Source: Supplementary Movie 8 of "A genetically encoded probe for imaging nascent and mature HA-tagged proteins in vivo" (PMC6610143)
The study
The authors build a genetically encoded single-chain antibody fragment against the HA epitope (the "HA frankenbody", FB), fuse it to fluorescent tags, and test it as a live-cell probe for HA-tagged proteins in cell lines, neurons and zebrafish embryos.

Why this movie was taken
It is part of the tests in neurons. A dendrite of a cultured rat primary cortical neuron is filmed, 4-12 h after co-transfection with FB-GFP and the reporter smHA-KDM5B-MS2, which encodes the nuclear protein KDM5B with a 10×HA tag at its N-terminus. The single greyscale channel is FB-GFP, both free and bound to HA epitopes; the mRNA itself is not labelled in this channel. No drug is added. Widefield (HILO) imaging, 13 z-planes 0.5 µm apart per time point, probably shown as a maximum projection; about 14 s between frames, for 23 min 25 s (clock h:min:s). Field 66.56 µm wide; scale bar 10 µm.

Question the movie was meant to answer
How is the FB-GFP signal distributed in the dendrite of a neuron expressing the reporter, and how, if at all, does it change position over time?

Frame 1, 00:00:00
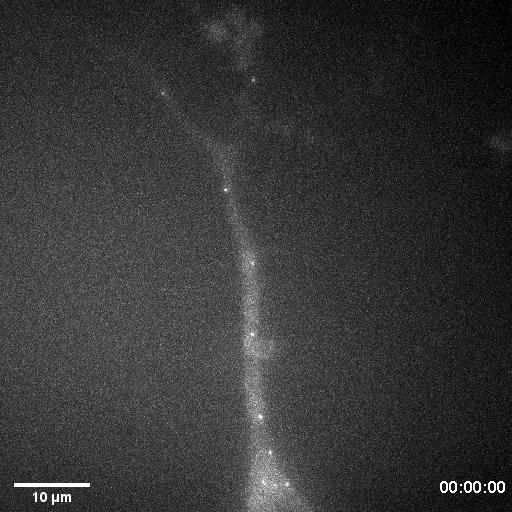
The dendrite of this cortical neuron is making its own supply of a tagged protein, and FB-GFP reports where. FB-GFP is a small cytosolic antibody fragment that fills the neuron and binds HA. Because the 10×HA tag sits at the N-terminus of KDM5B, it is the first part to leave the ribosome, so FB can bind while the rest of the chain is still being made. Several ribosomes on one mRNA would gather many FB-GFP molecules into one bright point, whereas finished KDM5B would disperse and, as a nuclear protein, be imported into the nucleus. In other neurons, mRNAs travel in dendrites as granules hauled by kinesin and dynein along microtubules, with pauses; the movie can test whether these sites move.

At the start, diffuse FB-GFP, probably mostly unbound, fills the shaft and brightens where it widens toward what is probably the soma. Against it stand discrete puncta: several near the base, then others roughly 10 µm apart along the shaft and into the thin distal part, with one on a fainter neighbouring process. They are probably polysomes, which would place translation far from the soma, but with mRNA unlabelled, clusters of finished HA protein remain possible. One frame cannot show whether they move.

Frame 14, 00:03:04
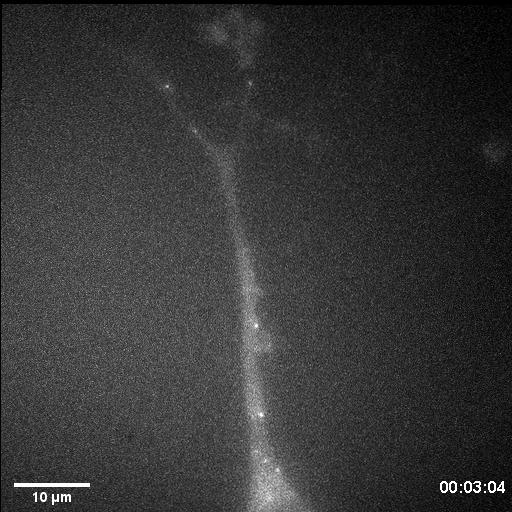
Motors are probably hauling one of the HA-rich particles through the dendrite. The punctum just below the branch point holds still for about 40 s, then runs past the fork into the thin branch at 0.1-0.25 µm/s. It backs up about 1.5 µm by 01:53, then covers almost 7 µm in the next 14 s (about 0.5 µm/s), ending near the distal punctum, which stays almost put. It then reverses and by 03:04 has come back about 4 µm. Such runs and reversals suggest opposing motors, or a switch between microtubules, which in vertebrate dendrites have mixed polarity (PMC6050278); mRNA granules in hippocampal dendrites run both ways at about 1 µm/s between rests (PMC10946522). Free diffusion of so large a particle would be unlikely to give this. If it is a polysome, it is travelling with its nascent chains.

The two bright shaft puncta nearer the soma barely move, so they are probably tethered or paused. The next one distally drifts about 1.3 µm toward the soma and dims by 03:04, though a faint point remains; partial chain release or leaving focus could explain that. One punctum at the base creeps steadily about 2.4 µm toward the soma, too slowly for a motor run; fainter ones there are too ambiguous to follow.

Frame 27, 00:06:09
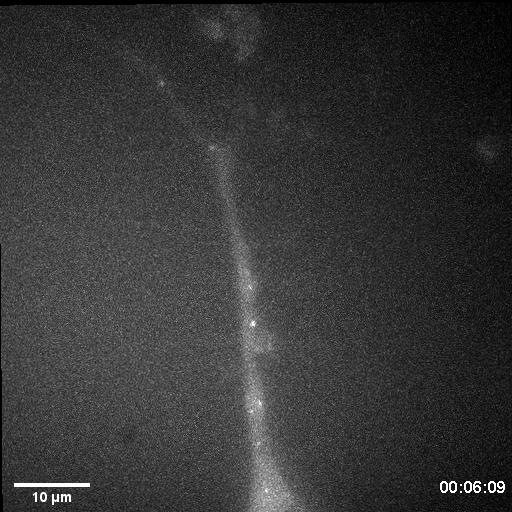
The travelling HA particle continues its return toward the soma, but now in short steps. It covers about 3.5 µm relative to the fork, mostly by 05:12, with an early pause, then stays nearly still for the last minute beside the branch point. Its average is several times slower than on its outward run. Brief motor pulls separated by pauses would explain this; docking at the branch point is a guess.

In the faint second branch, another particle makes a long run. It leaves its resting place after 03:04 and moves about 9 µm away from the fork by 04:15, at 0.1-0.3 µm/s, before being lost near the edge of view. One particle thus runs distally while the first creeps toward the soma, which favours separate motors.

The bright mid-shaft punctum and the distal one hold position, so they remain probably anchored. The bright punctum closer to the soma shuttles back and forth by 1-1.5 µm, ending more distal with a fainter punctum beside it, as a loosely tethered or motor-contested particle might. The dimmed punctum beyond the mid-shaft one stays faintly visible until about 05:00; from about 05:40 one appears roughly 2 µm nearer the soma and is clearer at 06:09. It may be the same particle after a short move, a new arrival, or renewed translation.

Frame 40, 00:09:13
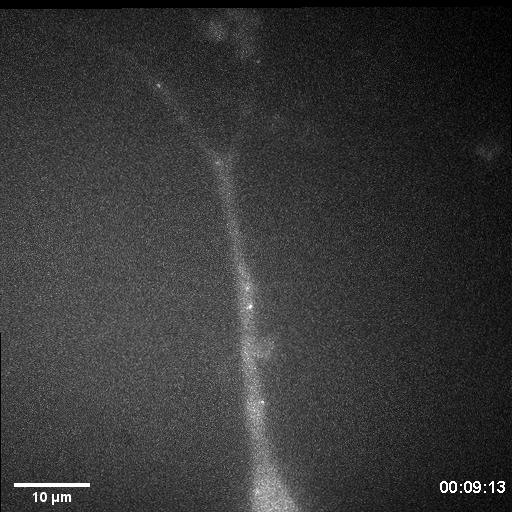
The mid-shaft HA particle, which I had called probably anchored, now moves, so it was better described as paused. It creeps until about 08:17, then takes a step of roughly 1.4 µm away from the soma by 08:45, and slows again. A short motor pull after release from a tether would explain this, and the nearby shaft swelling does not shift with it. The fainter punctum ahead keeps its place, so their gap halves to about 2.5 µm. Its persistence makes it a real structure rather than flicker, though its origin is still open.

The earlier traveller moves another 1-1.5 µm toward the soma, mostly by 07:34, then rests at the fork. The distal punctum barely moves. In the second branch a punctum is back in view by 06:37, perhaps the one that ran out; it rests for about two minutes and by 09:13 has started back toward the fork, about 2 µm. Particles in one neuron thus move and pause independently, as expected if each has its own motors and tethers.

The companion of the more proximal punctum brightens at 07:34, shifts about 2 µm toward the soma by 08:17 as it weakens, and is lost after 08:45. Puncta at the base also fade. Chain release, dispersal or focus could each contribute; bleaching is less likely, because the bright mid-shaft particle keeps its brightness.

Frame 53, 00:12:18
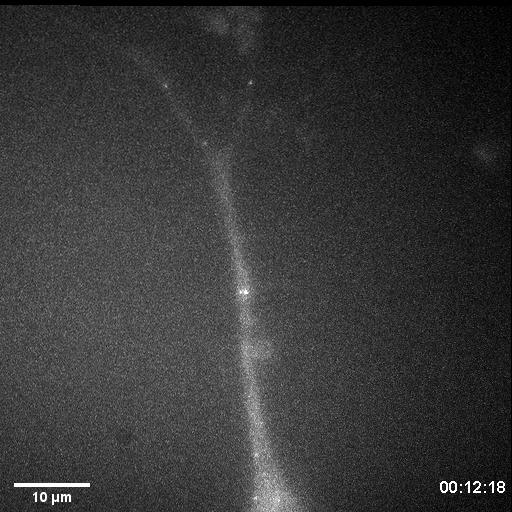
Two HA-rich particles that have kept apart in the mid-shaft now come together. The bright one stays put until about 10:53 and slips about 1 µm toward the soma by 11:21. It then reverses and, after a slow minute, runs about 2.5 µm distally within the last 14 s, close to 0.2 µm/s. The fainter one jitters by about 1 µm, and by 12:18 the two lie side by side, about 0.7 µm apart across the shaft. A back-slip before a run suits opposing motors. A shared docking site or chance passing could explain the meeting, though one particle moving during the z-stack might also appear double.

The earlier traveller reverses again, leaving the fork for the thin branch in small steps totalling about 3 µm, so that stop was temporary. In the faint second branch, the punctum completes its return, moving about 3 µm toward the fork by 09:42, then holds.

The proximal shaft punctum dims abruptly by 10:10 and afterwards is seen only weakly and intermittently, which favours focus or partial loss of signal over one complete release of chains.

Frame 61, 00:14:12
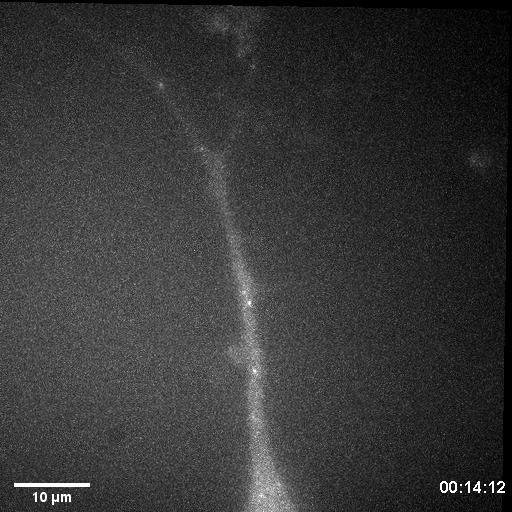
The mid-shaft pair separates again, so they were probably two HA-rich particles passing or briefly docking, rather than fusing or one particle imaged twice. The brighter moves toward the soma, opening a gap of about 2.5 µm by 12:46, which narrows to 1.4 µm by 14:12.

Nearer the soma, motors probably carry another particle outward. A punctum near the base is replaced by a bright one 5 µm more distal by 13:01, then by one another 5 µm on, faint at 13:15 and clear at 13:29, where it largely holds. Each 5 µm takes one 14 s interval, about 0.35 µm/s, within the range of the first traveller's run. A faint punctum remains at the midpoint; it may be the dimmed proximal particle, already near there, and separate particles appearing and dimming are also possible.

The stop lies near a diffuse side swelling, which switches to the opposite side of the shaft between 13:01 and 13:15. The dendrite shifts by less than 1 µm at that time, so drift does not explain it: perhaps a mobile protrusion, or a neighbouring structure that flipped.

The second-branch punctum heads away from the fork after 13:29, about 2 µm. The first traveller barely moves.

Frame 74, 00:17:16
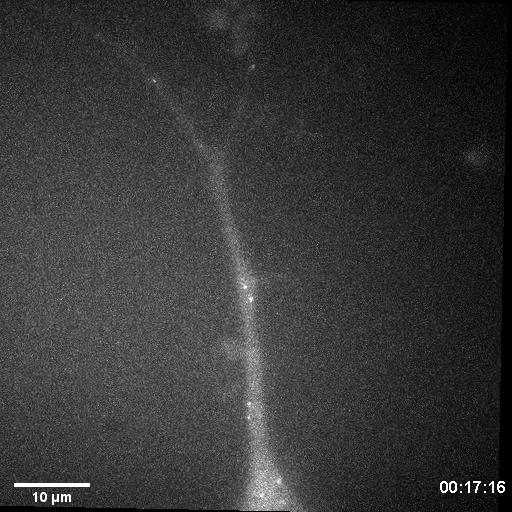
The particle near the side swelling now runs back toward the soma, so that stop was a pause, probably ended by a switch in motor activity. It holds until 14:40, creeps about 0.5 µm by 15:08, covers roughly 2 µm in the next 28 s and 1.5 µm more by 16:19, then stays put. It stops about 1.7 µm short of the faint punctum noted earlier as left at the midpoint. That punctum keeps its place throughout, so the two are separate HA-rich particles. A spot followed from frame to frame here also makes the earlier outward run more credible as transport, rather than puncta appearing and dimming. Even at its fastest, about 0.14 µm/s, the return is slower than that run.

The mid-shaft pair widens to roughly 2.5-3 µm, then narrows to 1.7 µm without meeting, with the fainter member brightening by 17:16. This fits loosely confined neighbours, though focus could explain the brightening.

The first traveller and the second-branch punctum now hold, and the distal one shifts by 1 µm at most. Puncta at the base still appear and vanish too quickly to track.

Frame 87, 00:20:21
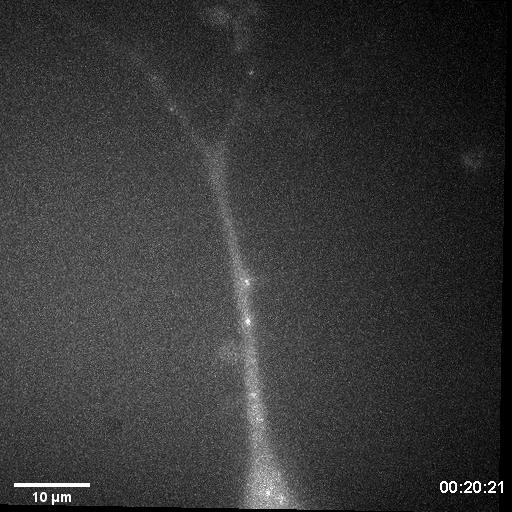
Two HA-rich particles resume long runs in opposite directions almost simultaneously, which argues against bulk flow in the dendrite and for independent motor transport. The brighter mid-shaft particle heads toward the soma: it jumps about 2.3 µm in the 14 s after 17:16 (0.16 µm/s), rests until about 18:00, and has covered about 4.4 µm by 18:56. It then reverses, returns about 1.5 µm by 19:52 and nearly stops. My reading of this pair as loosely confined neighbours therefore no longer holds for this member. Its partner stays beside the shaft's slight bulge, dimming around 18:56-19:24, and their gap ends near 5 µm.

Meanwhile the first traveller runs distally in the thin branch: about 4.4 µm between 17:45 and 18:13, near 0.15 µm/s, then about 2.4 µm more by 18:56, before slipping back slightly and settling. The distal punctum ahead dims, more likely by defocus or loss of bound FB than by bleaching, since the mid-shaft particle does not fade.

Nearer the soma, the other pair draws together by 18:13, then separates to about 3.3 µm, the outer member drifting outward. Still visible after these moves, the particles are probably stable assemblies, whether polysomes or HA-protein clusters.

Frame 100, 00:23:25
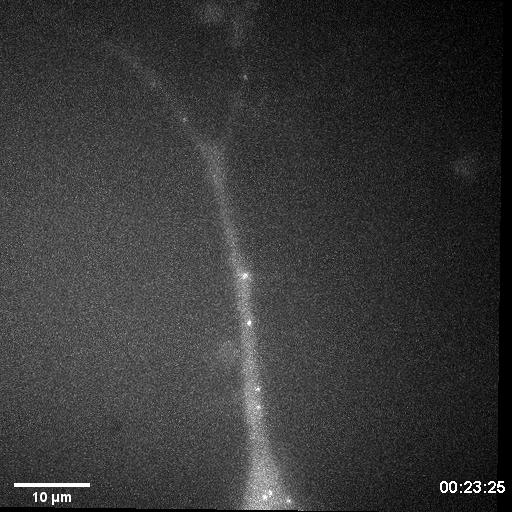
The neuron ends the movie with its HA-rich particles mostly paused, making short moves. Near the soma, both members of the pair shift outward between 20:49 and 21:18, the inner by about 1.5 µm and the outer by about 1 µm. Their gap narrows to about 2.5 µm, while the bright mid-shaft particle holds, so this is not the whole dendrite shifting. Brief motor pulls could explain it.

In the thin branch, two puncta are visible together at 20:49 and 21:03: one where the first traveller had rested, which moves about 2 µm distally and is then lost, and one about 2 µm nearer the fork, which stays and only jitters. The traveller's later identity is therefore uncertain; a second particle may have arrived between frames or come into focus.

At the shaft's slight bulge, the partner resolves into two points, up to 0.9 µm apart across the shaft, then lying along it, before they nearly coincide at 23:25. Their persistence over several time points favours two particles confined together, perhaps by a spine-like protrusion, over one blurred during the z-stack. The partner's earlier brightness changes may partly reflect their overlap.

Discrete particles thus remain after 23 minutes, alternating pauses with runs both ways. In another neuron of this study, puromycin, which releases nascent chains, removed most such puncta within about 80 s, so these are probably translating too, though this neuron was not tested.

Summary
This neuron makes an HA-tagged protein, and its diffuse FB-GFP binds the tag as soon as it leaves the ribosome. An mRNA carrying several nascent chains should therefore appear as a bright point. FB-GFP fills the dendrite, and discrete HA-rich particles, probably polysomes, persist from the base to the thin branch throughout.

The particles mostly pause or creep, interrupted by runs in both directions, probably driven by motors on microtubules. One ran about 12 µm distally by 02:07, reversed, rested near the fork around 06:09-09:13, then ran distally again from 17:45 to 18:56. In the second branch, a particle ran about 9 µm outward from 03:04 to 04:15; one, perhaps the same, came back toward the fork by 09:42. The bright mid-shaft particle only crept until about 08:17, met a fainter neighbour at 12:18, separated, and by 18:56 had travelled 4.4 µm toward the soma. Nearer the soma, a particle apparently moved outward around 13:00, then returned from 14:40. By 23:25 most particles were paused or jittering. Opposite, independent runs within one neuron argue against bulk flow or stage drift.

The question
The movie answers this clearly for distribution and partly for movement. FB-GFP is diffuse along the shaft, dimmer in the thin branches, with discrete puncta extending tens of micrometres from the base (00:00, 06:09, 23:25). Puncta change position individually: runs mostly at 0.1-0.35 µm/s between frames, reaching about 0.5 µm/s once (01:53-02:07), reversals, and pauses lasting minutes. The pair at 12:18, well separated by 23:25, shows relative motion that field drift cannot explain. Many puncta at the base and some dimming ones could not be followed across 14 s intervals, and two puncta in the thin branch after 20:35 leave the first traveller's identity uncertain. This movie alone does not show that puncta are translating, because mRNA is unlabelled and no drug was added; in another neuron of the study, puromycin removed most puncta within about 80 s, which supports polysomes.

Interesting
1. The bright mid-shaft particle lasts the whole 23 minutes without losing brightness, while moving and pausing. At measured elongation rates of 3-13 amino acids per second (PMC12133301), one tagged KDM5B chain of about 1,870 residues (PMC6816579 for the protein's length and a similar tag) takes roughly 2.5-10 minutes, so a lasting polysome needs repeated initiation; a cluster of finished HA protein would not. Persistence is fairly sure, its cause unknown. Test: label MS2 sites with coat protein, then add puromycin while following one long-lived particle.

2. Two particles stay close beside the shaft's slight bulge late in the movie (resolved after 20:21, nearly overlapping at 23:25). The bulge might be a docking or confinement site, such as a spine base; in other neurons, reporter mRNAs dock near synapses (PMC6639396). Confidence is low to moderate, as chance is possible. Test: image faster with spine, microtubule and actin markers, and compare dwell times inside and outside bulges.

3. The diffuse side swelling lies on one side of the shaft through 13:01 and on the other at 13:15, within one 14 s interval, while the dendrite itself shifts by less than 1 µm. It could be a mobile protrusion or a separate process crossing the dendrite. The change is clear, the identity unsure. Test: add a membrane label and image faster in three dimensions.

